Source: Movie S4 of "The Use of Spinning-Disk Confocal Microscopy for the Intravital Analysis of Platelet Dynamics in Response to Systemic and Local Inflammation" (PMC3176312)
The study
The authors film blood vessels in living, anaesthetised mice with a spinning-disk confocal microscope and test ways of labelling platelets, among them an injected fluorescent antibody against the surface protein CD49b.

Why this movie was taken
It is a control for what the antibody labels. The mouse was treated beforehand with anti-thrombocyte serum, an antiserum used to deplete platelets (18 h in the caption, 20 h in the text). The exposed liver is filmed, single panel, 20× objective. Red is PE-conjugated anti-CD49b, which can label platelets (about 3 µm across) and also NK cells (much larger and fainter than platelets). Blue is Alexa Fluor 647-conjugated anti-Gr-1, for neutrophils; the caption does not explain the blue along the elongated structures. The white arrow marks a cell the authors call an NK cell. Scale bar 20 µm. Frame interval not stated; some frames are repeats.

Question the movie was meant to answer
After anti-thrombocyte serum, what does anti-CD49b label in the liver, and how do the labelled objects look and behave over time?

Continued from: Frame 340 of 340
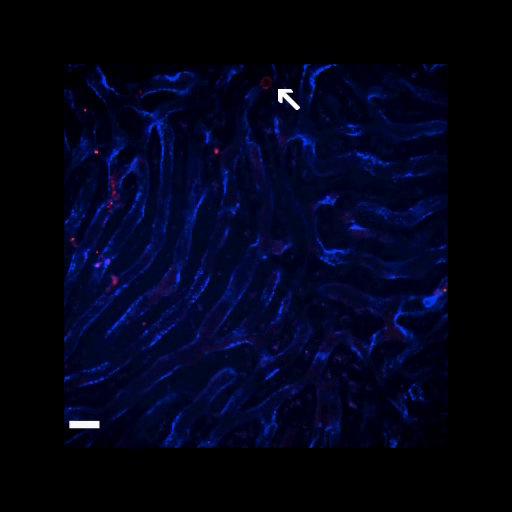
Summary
Liver sinusoids carry blood between hepatocyte plates, past endothelium and Kupffer cells that take up immune complexes (PMC2410242). After anti-thrombocyte serum, the liver mostly held its labelled material still. The 340 frames contain 57 exposures, each shown about six times. The interval is unknown; the arrival times in companion movie S8's caption would suggest about ten seconds in all if playback is alike, which is a guess. CD49b-bright dots of about 2–3 µm stayed in their places, with no clear recruitment or release. The NK cell formed no protrusion and ended within about 1.5 µm of its start. Its CD49b fell by about 70%, but not steadily: the rim lost contrast by frame 128 and recovered by frame 158. Many dots faded, some to background, while a few brightened up to twofold (frames 1–340). Bleaching cannot brighten, so depth or tilt changes contributed, and slow loss of single dots cannot be excluded. Brief CD49b-positive objects appeared in one exposure each (frames 56–61 and 170–175). Faint signal filled single lumens for one exposure (frames 122–127, 152–157, 314–319 and 338–340), perhaps as antibody-containing plasma and red cells alternated. Gr-1 outlined the sinusoid walls throughout; few bodies resembled neutrophils.

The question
The movie answers most of it. After the serum, anti-CD49b labels one lymphocyte-sized cell, about 7–8 µm across with a surface rim, and a limited set of much smaller, mostly brighter particles (frame 1). Both kinds stay in place. Size, rim and dimness fit the authors' NK cell, but CD49b alone does not prove its identity, since some NKT cells also carry the DX5 epitope (PMC3097004). What is missing is free platelets: the same detection finds two brief bright objects in all 57 exposures here, but about 48 changing objects per exposure in the untreated liver of Movie S2. That supports strong depletion of circulating platelets, although display settings may differ. Held dots are present in both (about 23 here, 39 in S2), so those here could be ordinary adherent platelets, survivors or remnants in phagocytes; stillness cannot separate these. NK-cell speed cannot be measured without a time scale.

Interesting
1. The serum seems to spare held CD49b particles more than circulating ones, and they lie mostly in sinusoids on one side of the tissue (frames 1–340). Local macrophages may be clearing antibody-coated platelets, or platelets may stick there; I am moderately sure of retention, unsure of its cause. Labelling CD41 and F4/80 with z-stacks before and after serum, then depleting Kupffer cells, would test this.

2. A pair of bodies about 3–4 µm across carries both Gr-1 and CD49b, and nearby sinusoid walls show Gr-1 puncta (frames 161–194). Gr-1 lines the sinusoids in untreated Movie S2 too, so the wall signal does not need the serum. Endothelial Ly6C or antibody uptake could explain it; confidence is low to moderate. Isotype controls, a Ly6G-specific antibody, endothelial and macrophage markers, and a pH-sensitive dye would separate binding from uptake.

3. Faint CD49b-channel signal fills and leaves single sinusoid segments within one exposure while their walls hold still (frames 122–127, 152–157, 314–319). Local blood composition may be fluctuating; confidence is low to moderate, because the signal is dim, though the same segment filled twice. Fluorescent dextran and labelled red cells, filmed at a known fast rate, would test it.

